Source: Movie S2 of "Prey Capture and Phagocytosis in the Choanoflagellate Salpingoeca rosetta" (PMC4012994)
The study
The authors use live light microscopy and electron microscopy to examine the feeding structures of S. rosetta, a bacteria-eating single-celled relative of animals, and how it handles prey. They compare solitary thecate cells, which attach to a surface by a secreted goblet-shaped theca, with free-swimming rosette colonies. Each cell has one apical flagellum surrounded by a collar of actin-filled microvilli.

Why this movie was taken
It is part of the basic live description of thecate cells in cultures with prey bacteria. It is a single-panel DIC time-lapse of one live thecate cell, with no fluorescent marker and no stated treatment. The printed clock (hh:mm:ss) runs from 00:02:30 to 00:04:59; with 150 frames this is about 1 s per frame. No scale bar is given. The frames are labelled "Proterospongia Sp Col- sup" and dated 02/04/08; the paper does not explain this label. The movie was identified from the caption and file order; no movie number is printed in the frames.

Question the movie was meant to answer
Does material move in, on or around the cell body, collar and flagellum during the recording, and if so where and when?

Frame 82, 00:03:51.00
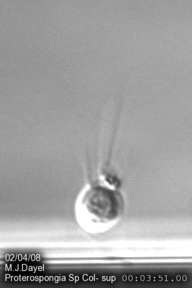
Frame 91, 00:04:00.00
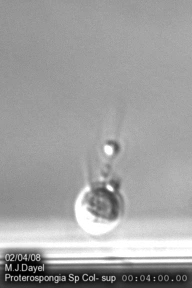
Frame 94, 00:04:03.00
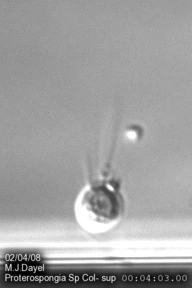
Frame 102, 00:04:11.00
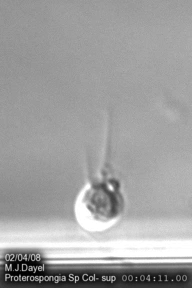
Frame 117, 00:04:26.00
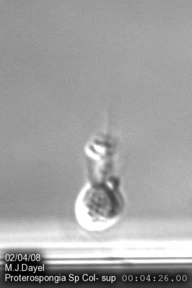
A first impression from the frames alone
The flagellar envelope switches between narrow and wide within about one frame, and the narrow state is probably not a pause. Seen: the axial line is narrow until 3:49, becomes a wide two-edged swaying band from 3:50 to 4:09, and is narrow again at 4:10. Both switches take about one frame. The clump is shot outward at 4:28-4:29 while the line is narrow, so outward flow seems to persist in the narrow state. Inference: the beat plane turns relative to the view, or the flagellum has two amplitude states. The posture shift that accompanied opening does not explain closing: the apex stays near its lowered position from 4:07 to 4:11 while the band closes. A switch in beat geometry could redirect the feeding current or help dislodge material. The lobed body comes free during the wide state, but one coincidence cannot establish a link.

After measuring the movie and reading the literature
Flagellum's blurred beat widened once, for twenty seconds
In one attached choanoflagellate, the blurred outline of the beating flagellum nearly doubled in width for 20 seconds and then narrowed again within a second, during a waste-ejection episode; the cause is not established.

What cannot be decided comes first. At one frame per second and in one view, a wider blur may mean a larger beat, a turned beat plane or a re-aimed axis. No second movie shows a repeat: 0 of 1 testable; Movie S3 does not resolve the flagellum.

The observation itself is sound, as one episode in one cell. The flagellum appears as a soft line about 8 px wide to frame 80, a two-edged band about 15 px wide in frames 81-100, and a narrow line again from 101. Closing takes one frame; opening settles over one to three. The edges move one at a time: the left one outward at opening, the right one inward at closing. The wide band also reaches about 5 px further even before any ejected body is beside it. Focus proxies, background and frame duplication show no step at closing.

The biology around it is an egestion, as the source paper says of this movie. From frame 69 material rearranges at the apex and the axis is deflected right. At 81 the apex sinks and the band opens. A body leaves at 90-91, lingers, and moves off at 100. Width and axis reset in the next frame with the cell body still (correlation 0.996). The first reader noted one coincidence; the closing is a second.

I then tested whether material at the base explains the width. It does not in any simple way. The inside-collar signal is the same in wide frames 92-100 (14.2) and narrow frames 101-112 (14.1), and as high in narrow frames 69-80 and 113-121 as in wide 81-90. Of two large lumps that left, only one left during the wide state. The other also lingered for three frames before being swept off, so lingering does not prove a tether. A link to egestion remains the single likeliest cause, at about 40%, but a beat-plane or axis turn (30%) and a spontaneous switch (18%) are close behind.

The claim that the narrow state is not a pause is supported by one expulsion, smeared some 90 px outward along the narrow line. It shows flow then, not always.

The paper's text and all six figures contain no such switch. The nearest opened work finds S. rosetta beating irregular on sub-second scales; what is left as new is a single 20 s state. High-speed imaging in two views through several egestions would settle it.

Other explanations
1. Beat-plane or axis turn (~30%). For: apex and body move at opening, and an edge-on wave swinging out of focus would look narrower and shorter. Against: no body movement at closing (0.996), while PMC9671500 reports a fairly fixed central pair consistent with planar beating, so the flagellum would have to turn without the cell.
2. Spontaneous amplitude or waveform switch (~18%). For: width is unrelated to base material; S. rosetta beating is highly variable. Against: closing is within one frame of the body's departure, but this match was noticed after the fact in a movie with many events.
3. Focus or tilt artefact (~8%). For: the cell moved and the left rim sharpened at opening. Against: no step in focus proxies and no movement at closing. Not wholly excluded, since a flagellum can leave focus without the cell doing so.
4. Flagellum stopped in the narrow state (~4%). Against: 1 of 1 clear large expulsion in a narrow period is smeared some 90 px along and beyond the line. It shows flow at that moment, not throughout every narrow period.

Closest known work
Nearest opened: PMC7616083, 500 fps imaging of S. rosetta colonies with stochastic beats, widely varying frequency and correlation times under 1 s. Same: species and irregular beating. Left as new: one 20 s wide envelope with abrupt closing, in a thecate cell, overlapping an egestion.
PMC4012994 (source; opened): same movie; reports egestion, not the switch.
PMC9671500 (opened): S. rosetta flagellar structure, vane, planar beat; no such dynamics in passages read.
PMC7616088 (opened): C. flexa beat amplitude about 2.2 um, about 43 Hz; no switching in passages read.
PMC12637542 (not opened; abstract): states individual flagella can switch beat types; Leishmania.

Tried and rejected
Loading by material at the base: tested and not supported as a simple cause. Tether inferred from the body's lingering: weakened, since the narrow-state clump also lingers for 3 frames. Focus, drift or duplicate frames: no step at closing. Whole-cell roll at closing: correlation 0.996. Repeat in Movie S1: none clear; late widths discarded. Two scripts stopped partway and the missing parts were redone (13, 30). Eleven search queries were issued if the last mechanical-load query is counted separately from the choanoflagellate and flagellate ones (33 are the nine that returned lists); none listed this switch in a choanoflagellate. Only openly licensed papers were reachable; older monographs and Pettitt 2002 were not read.

